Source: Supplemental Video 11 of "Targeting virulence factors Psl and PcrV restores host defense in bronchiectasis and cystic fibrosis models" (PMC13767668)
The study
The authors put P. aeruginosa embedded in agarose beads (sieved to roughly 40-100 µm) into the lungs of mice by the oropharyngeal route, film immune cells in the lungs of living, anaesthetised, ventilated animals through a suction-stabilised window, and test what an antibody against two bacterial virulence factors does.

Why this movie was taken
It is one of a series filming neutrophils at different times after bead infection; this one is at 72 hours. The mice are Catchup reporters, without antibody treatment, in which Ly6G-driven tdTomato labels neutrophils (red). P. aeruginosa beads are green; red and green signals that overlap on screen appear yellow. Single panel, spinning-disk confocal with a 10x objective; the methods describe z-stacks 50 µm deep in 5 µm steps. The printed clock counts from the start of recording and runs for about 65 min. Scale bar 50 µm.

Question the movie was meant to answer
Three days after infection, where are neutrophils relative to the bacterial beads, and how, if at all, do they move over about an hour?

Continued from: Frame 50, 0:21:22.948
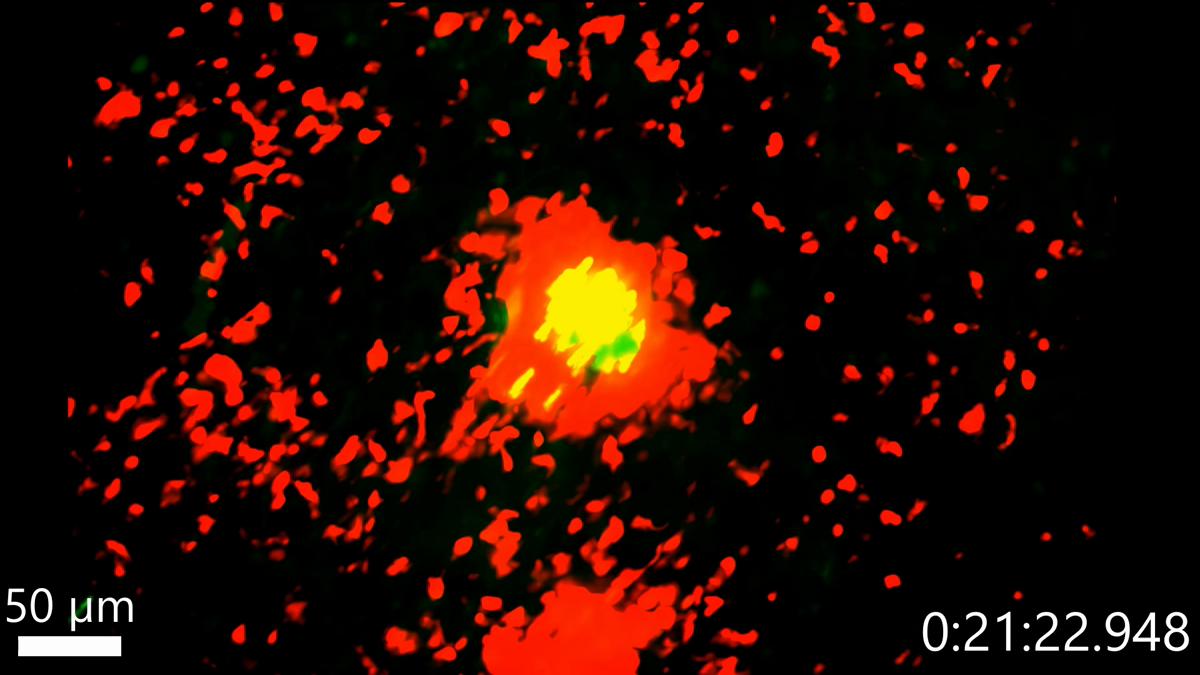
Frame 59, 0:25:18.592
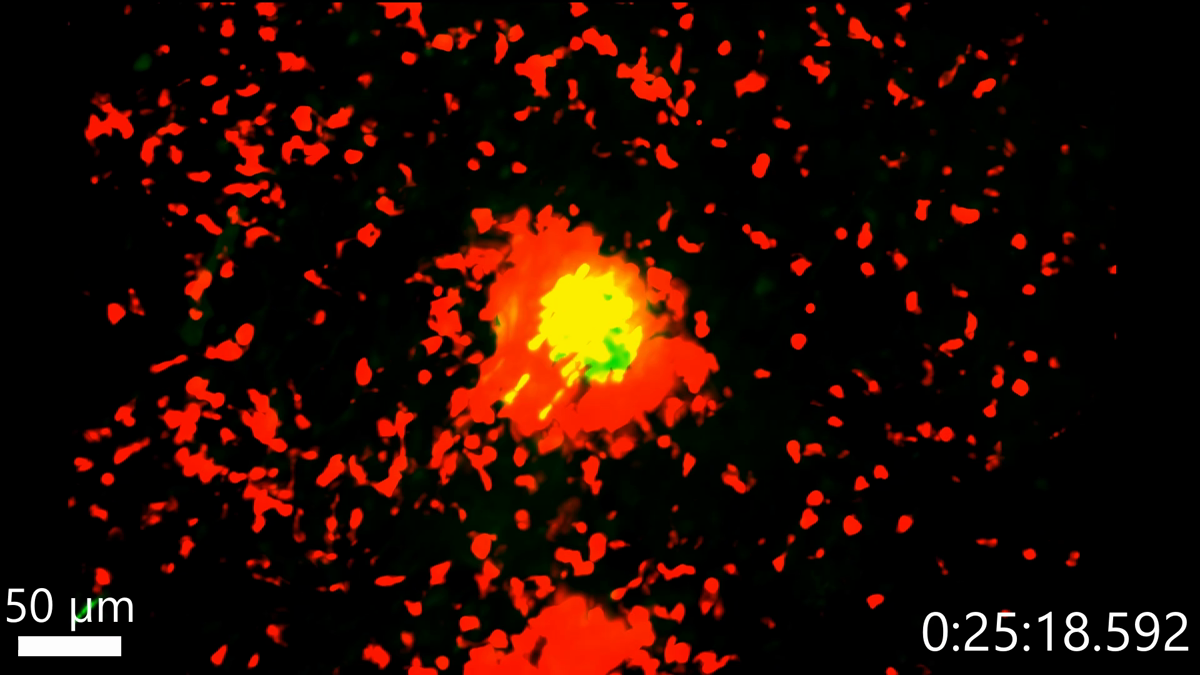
Neutrophils still enclose the bacteria without visible net recruitment, while their cover keeps thinning at one edge: about 8% of the core is now uncovered, against about 1% in the first ten minutes, and the dense mass is smaller than at 0:21. Cells between the two masses have also clearly rearranged. Allowing for tissue movement, the branched group there loosens over several minutes, leaving smaller bodies. Near the crowded side, a bar-like fringe cell joins a U-shaped chain that later breaks up. These changes span several lung positions, so distortion alone is unlikely; short crawling or shape change probably contributes.

Elsewhere, cells on both sides of the bead drift back and forth, then shift together by about 11 µm in the last new view, as moving lung would produce. Most single cells on the sparser side keep their neighbours, but about one in eight of those traceable moves more than 10 µm, with no bias toward the bead, so some are crawling.

The bacterial core barely shifts. Its foci lengthen just as the neutrophils lose their stretch, suggesting the two channels catch different moments of breathing. The uncovered bacterial patch does not show escape.

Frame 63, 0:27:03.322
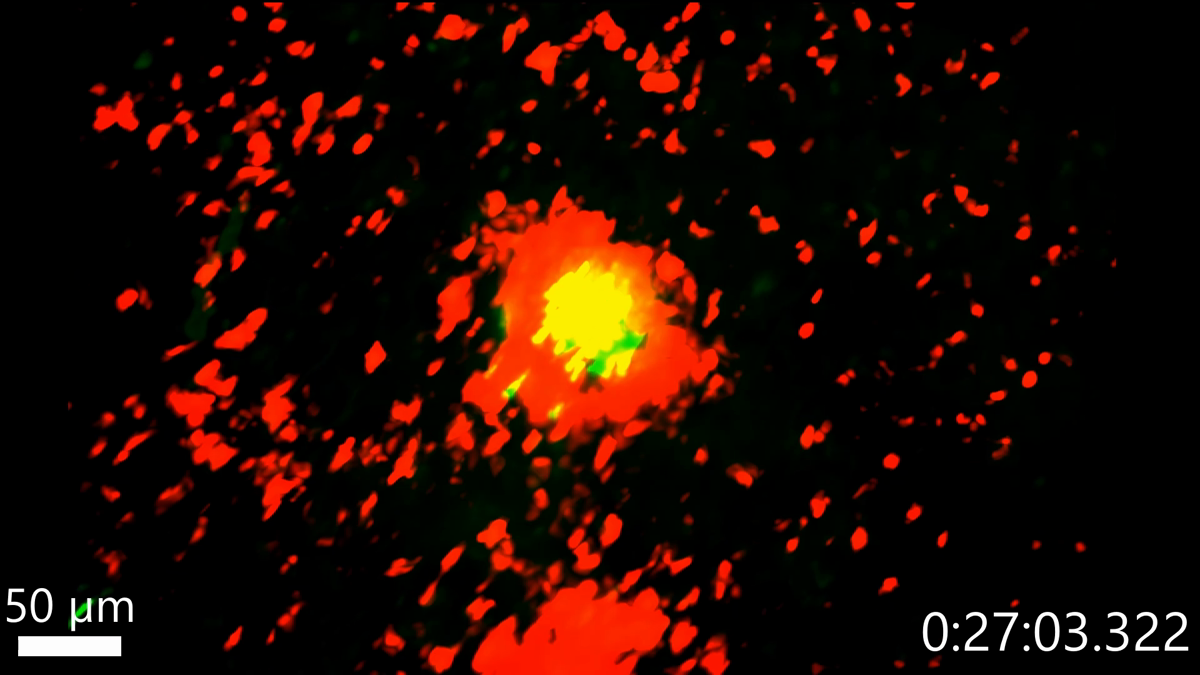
The neutrophils still enclose the bacteria without visible net recruitment, and most of this change is again lung movement. Two pairs of images are repeats, so only two new views exist. Across them, single cells on both sides of the bead and the second mass end displaced the same way by roughly 6-9 µm, and the diagonal stretching returns. Recruitment would bring opposite sides inward.

At the fringe, a lobed neutrophil group becomes one compact body and a chain near the crowded side separates; shape change could contribute, but the stretching could do both. Some cells between the two masses dim, probably by changing depth.

The bacterial core barely moves while the neutrophil mass slides past it, leaving one bacterial focus partly uncovered near the mass's edge. This does not show escape. The cleft below the core persists, again favouring a real local gap. One focus is now elongated alongside stretched neutrophils, so the opposite timing I noted last time is not a consistent rule.

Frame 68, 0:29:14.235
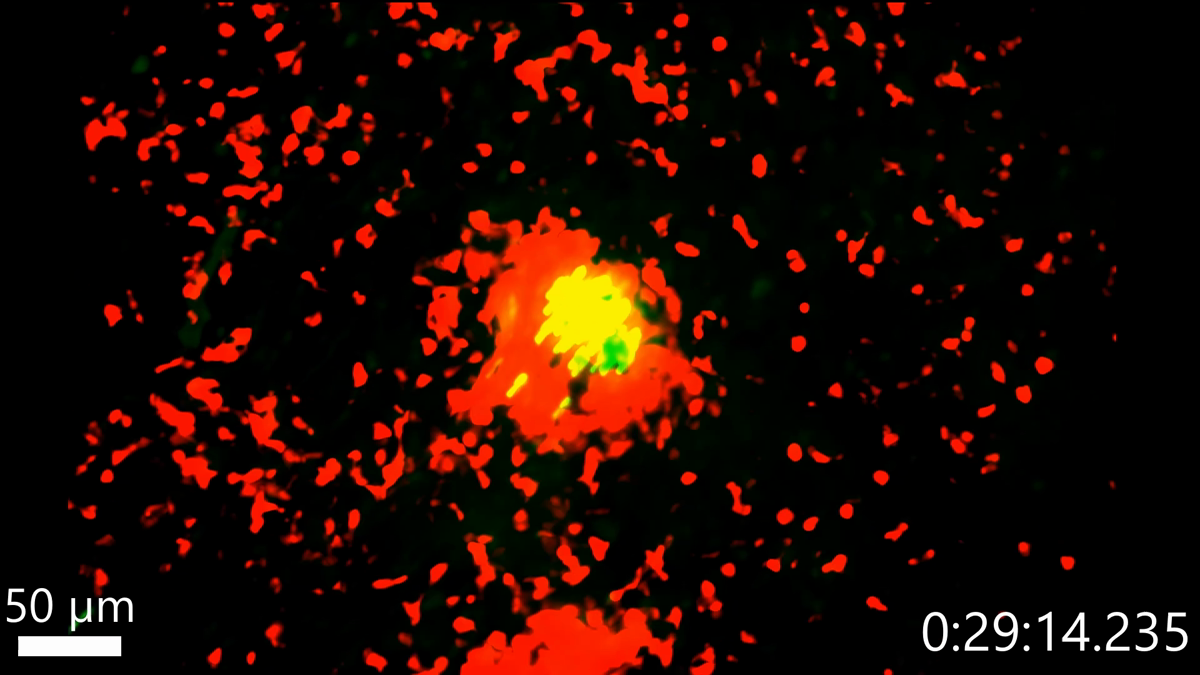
Neutrophils still enclose the bacteria without visible net recruitment, and the largest movement is again the lung's. Only two of the later views are new. Cells on both sides of the bead shift slightly one way, then about 12 µm back in the last new view. The second mass follows and partly leaves view, so its apparent shrinkage is not cell loss.

As the diagonal stretching lifts, neutrophils on the crowded side and at the fringe show bent, lobed outlines somewhat more often than those on the sparser side, many of which look compact. Shape is the only difference: after allowing for lung movement, no traceable cell on either side travels more than 10 µm in these two minutes. One sharp view shows shape, not crawling. A U-shaped chain again appears near the crowded side. If it is the earlier one, I was too quick to call its break-up cellular rearrangement; smear may have hidden it.

The bacterial core and foci barely move, and the partly uncovered focus regains tdTomato overlap as the mass slides back. The cleft below the core persists and about 8% of the core stays uncovered, consistent with a local gap.

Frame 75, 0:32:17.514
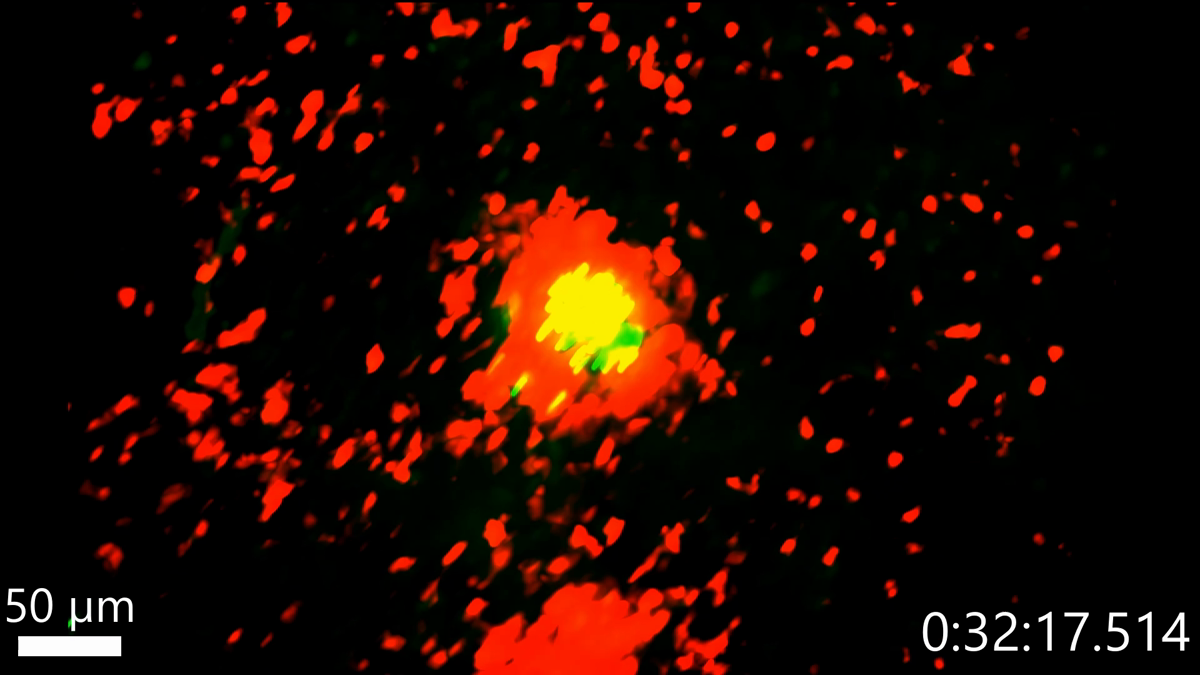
Neutrophils still enclose the bacteria without visible net recruitment; the interval is mainly another lung movement, caught in only three new views. Single cells on both sides, the dense mass and the second mass move together in steps, ending about 10-13 µm from their starting places, so the second mass again looks larger only because more of it is in view.

Allowing for that shift, the main neutrophil groups between the two masses keep their spacing, as do most single cells on the sparser side. Even these fringe cells therefore show little net travel in three minutes. Some dim cells there and on the crowded side fade, probably by changing depth. The U-shaped chain breaks into elongated pieces, but the stretching has returned and could hide its links.

The bacterial core barely moves. The cleft beneath it slides under bacterial signal, and the tdTomato-poor patch on the core also travels with the neutrophils, strengthening the case for real gaps in their layer. One focus is again partly uncovered by this sliding, which does not show escape.

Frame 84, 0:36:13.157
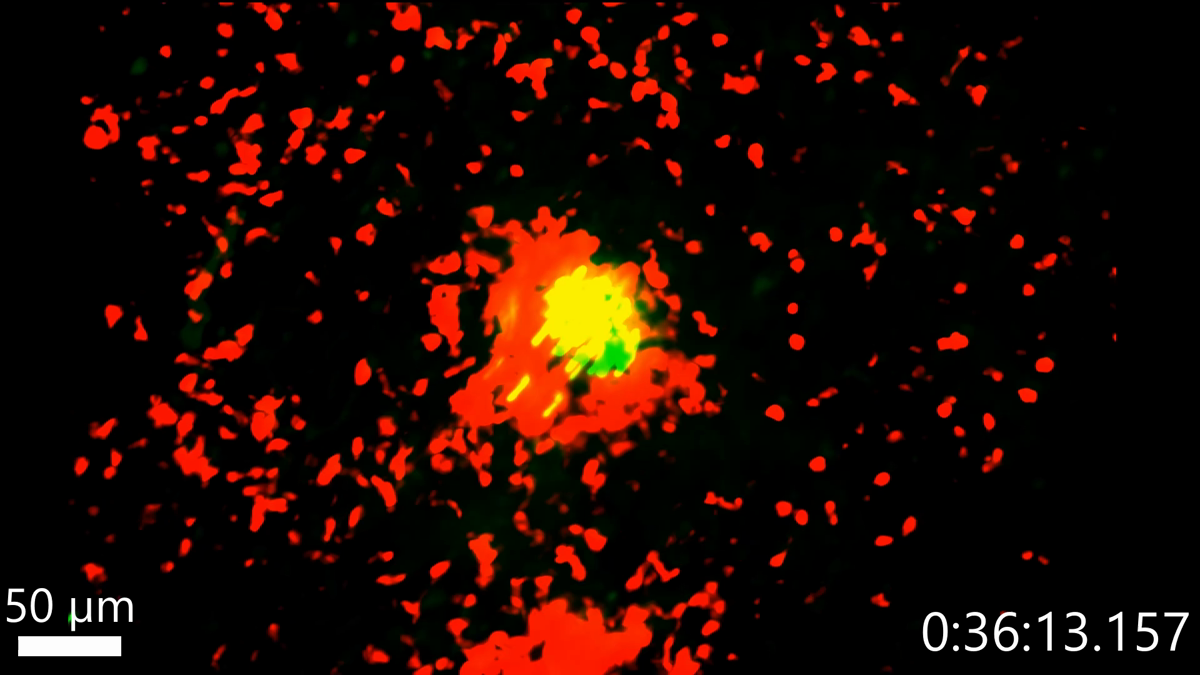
Neutrophils still surround the bacteria without visible net recruitment, and their layer is thinner and less continuous on the core's sparser flank: the uncovered share of the core rises from about 9% to 12%. Single cells on both sides of the bead and the dense mass drift one way, return, then jump together by roughly 11-13 µm in the last new view. They finish about 8-11 µm from where they began, which is lung movement again, not migration.

One neutrophil on the sparser side does crawl. Against its neighbours it moves roughly 20 µm toward the bead in about three minutes, stretching out as it goes, then rounds up and stops some 100 µm from the core. Most other cells there keep their neighbours, as do the main groups between the two masses, so this is one motile cell and not a recruitment stream.

The bacterial core barely shifts, but its tdTomato-poor patch travels with the neutrophils to the core's lower edge, as a hole in their layer would. Fine dark seams had opened along this flank, vanished when the stretching returned, and now reappear as a wider gap between fringe cells and the mass. Smear probably hides a loose, many-celled margin that is also losing cover. None of this shows escape.

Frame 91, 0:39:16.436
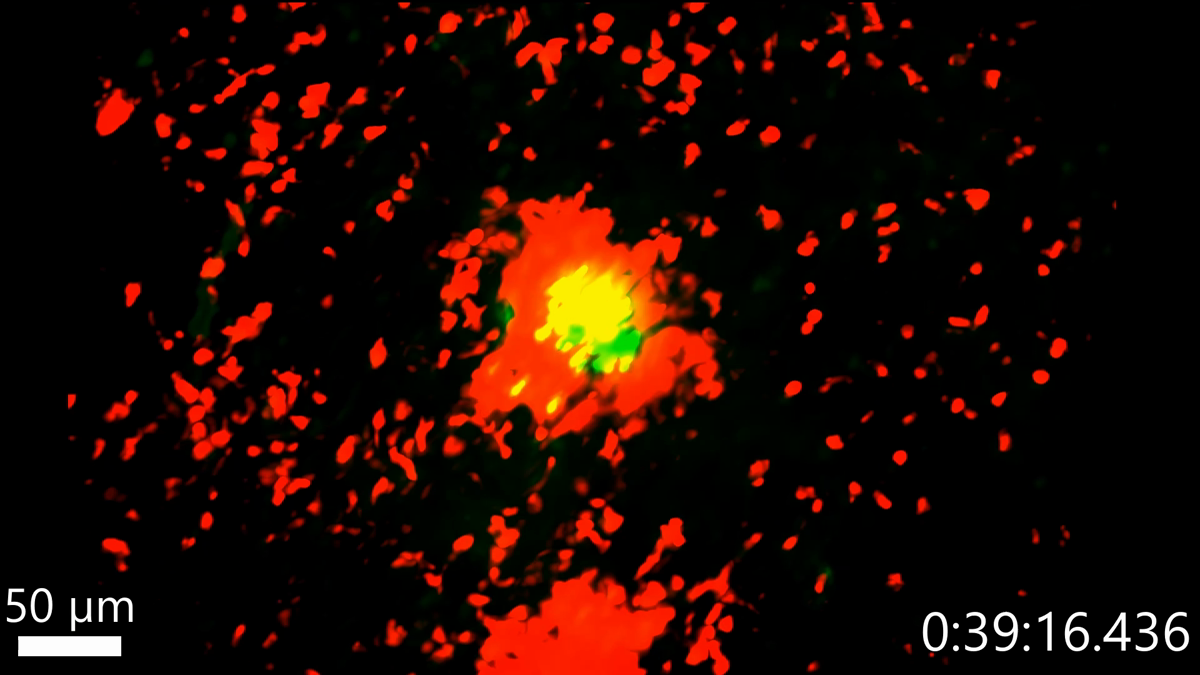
Neutrophils still surround the bacteria without visible net recruitment, but their cover keeps falling: about 16% of the core is now uncovered, against 12% three minutes ago, and nearly half of its quarter facing the second mass and the sparser lung. Single cells on both sides of the bead and both dense masses shift the same way by about 12-13 µm, mostly between the last two views, so the lung moved again. More of the second mass comes into view without growth, and most sparser-side cells keep their neighbours.

Cells between the masses do change shape. Before that jump, a two-limbed body near the second mass fills in, and it ends as one elongated body. A dim cell nearby draws out into a thin, branching strand, perhaps a crawling neutrophil with a trailing tail, though a depth change could look similar.

The loose margin on the core's sparser flank remains partly open even as the diagonal stretching returns, so it is probably a real discontinuity between neutrophils. The bacterial core barely moves. As the neutrophil layer slides, another tdTomato-poor patch appears on the core and the faint bacterial patch beside the mass is exposed again; neither shows escape.

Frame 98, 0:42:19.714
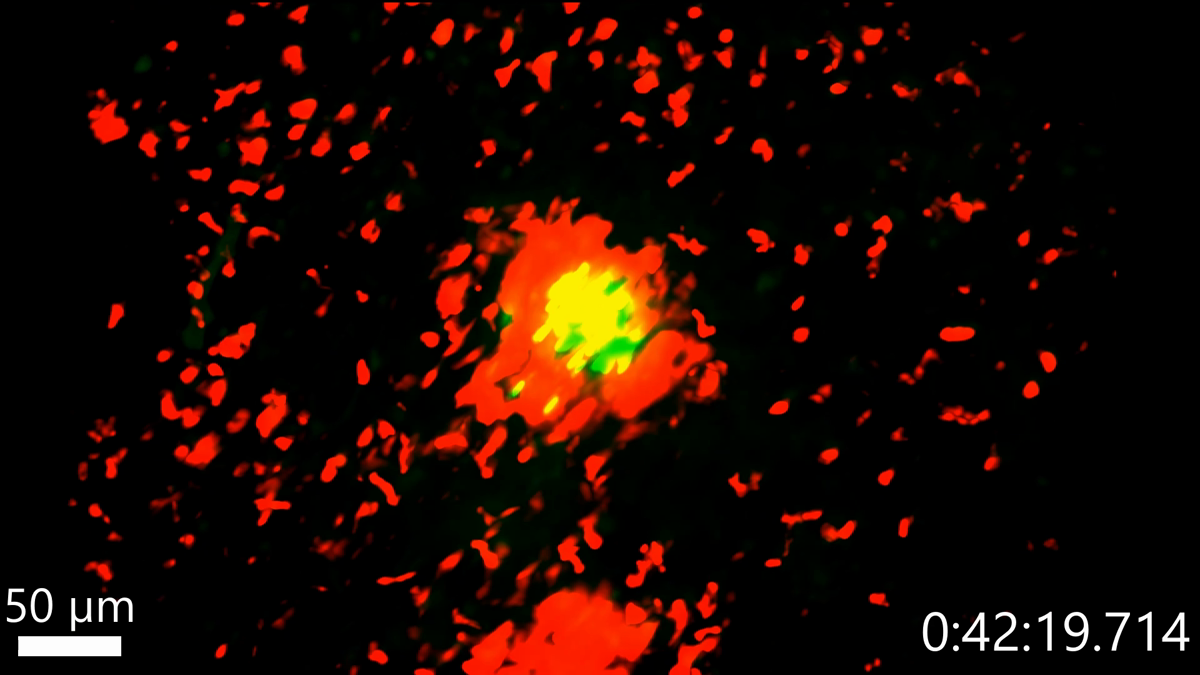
Neutrophils still surround the bacteria without visible net recruitment. Cells on both sides of the bead shift together, swing partly back, then shift again, ending about 8-14 µm from their starting places. That is lung movement, seen in three new views because the others repeat. The second mass retreats across the field edge by the same shift. About one traceable neutrophil in twelve also moves more than 10 µm against its neighbours, without approaching the bead.

On the crowded side, a row of neutrophils keeps its place along a faint strand, perhaps a small vessel or airway wall. An oval cell there shrinks to a small body with a thin extension, through shape change or a change of depth. Ragged outlines appear at once in widely separated cells, so motion during the stack is likelier than coordinated protrusion. The thin strand between the masses cannot be followed clearly, which weakens my crawling-tail reading.

The bacterial core barely moves. As the diagonal stretching lifts, seams appear in the neutrophil mass and tdTomato-poor slits over the core, and one focus is partly uncovered. About 17% of the core lacks tdTomato overlap, so a patchy, many-celled layer fits, but escape is not shown.

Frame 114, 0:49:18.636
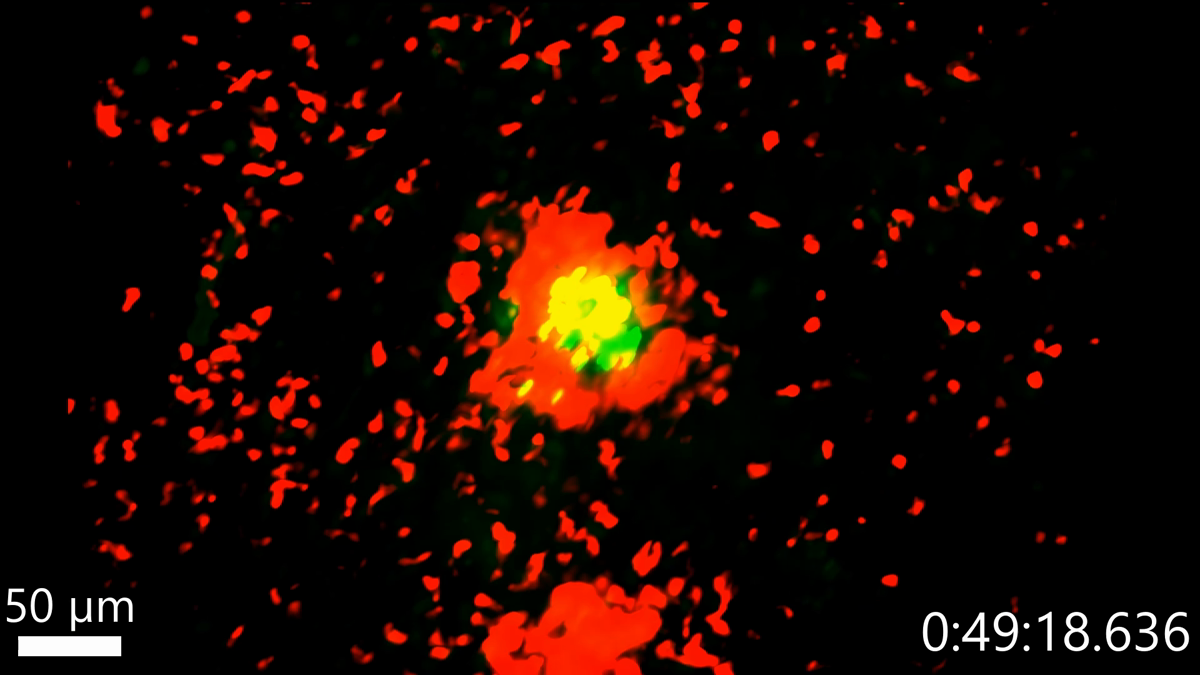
Neutrophils are still massed around the bacteria without visible net recruitment over this longer, seven-minute interval, but they cover less of them. Uncovered bacteria rise from about 17% to 21% of the core, now also along the sparser flank and not only at the lower edge, and the dense mass loses about a tenth of its area. Cells on both sides of the bead drift slightly, then shift together, mostly in the last 79 seconds, ending about 8-12 µm from where they began, as moving lung would produce. Clumps beside the second mass shift less, so the tissue probably deforms unevenly.

A compact neutrophil group next to the main mass on its crowded side keeps its gap and neither joins nor leaves, which argues against ongoing accretion there. Between the masses, two neighbouring bodies draw together into one within about 79 seconds, probably by short crawling or shape change.

The bacterial core barely moves, and its lower edge keeps a tdTomato-poor patch in every view, supporting incomplete local cover but not escape. Dark slits in the mass widen midway, then disappear while many outlying cells look compact. Smear alone therefore explains them less well than I suggested; neutrophils may close ranks, or the imaged depth may change.

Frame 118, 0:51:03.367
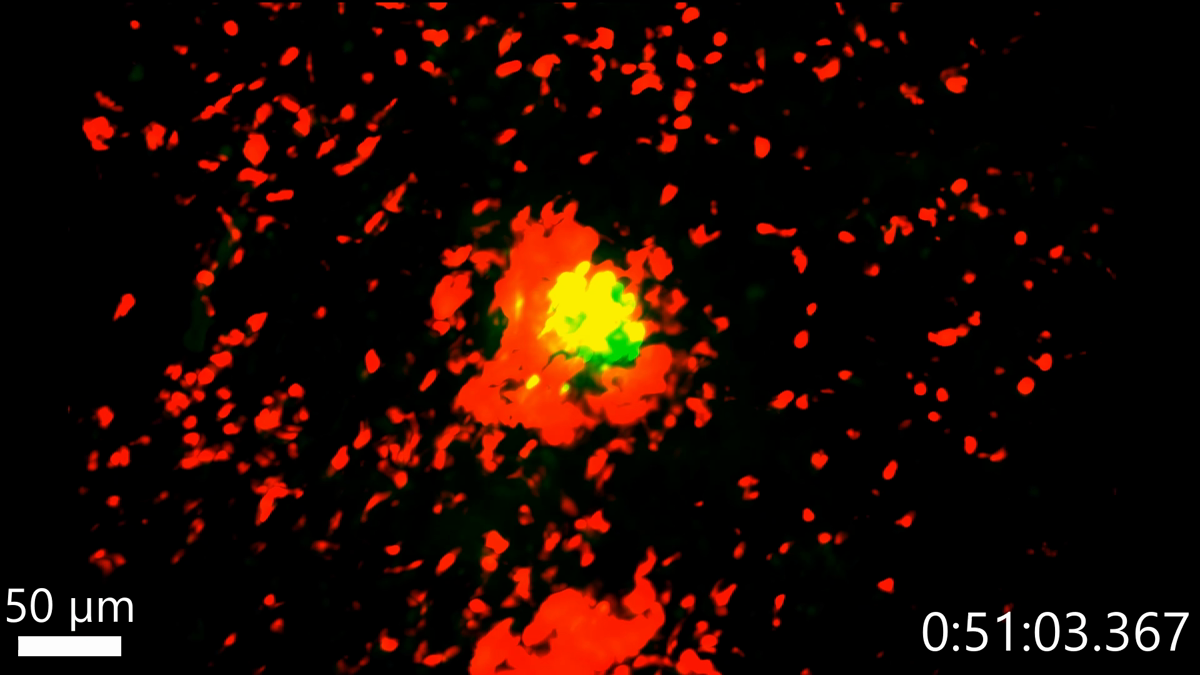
Neutrophils still hold around the bacteria without visible net recruitment. Only two new views exist, and across them cells on both sides of the bead, the dense mass and the second mass shift together by roughly 5-11 µm, again as moving lung would produce. The compact group beside the main mass keeps its gap, so it is still not being absorbed.

A notched neutrophil body at the edge of the second mass opens into a fork, then ends as an elongated strand continuous with that mass. Short crawling or shape change could bring it into contact, but overlap in depth could look the same, so this is not clear accretion.

The faint bacterial patch beside the main mass becomes partly overlapped as neutrophils slide over it, while the core's uncovered patch shrinks and the cleft beneath it persists. Dark slits open again next to the core; their quick return makes my suggestion that neutrophils closed ranks less likely than a change in motion or imaged depth.

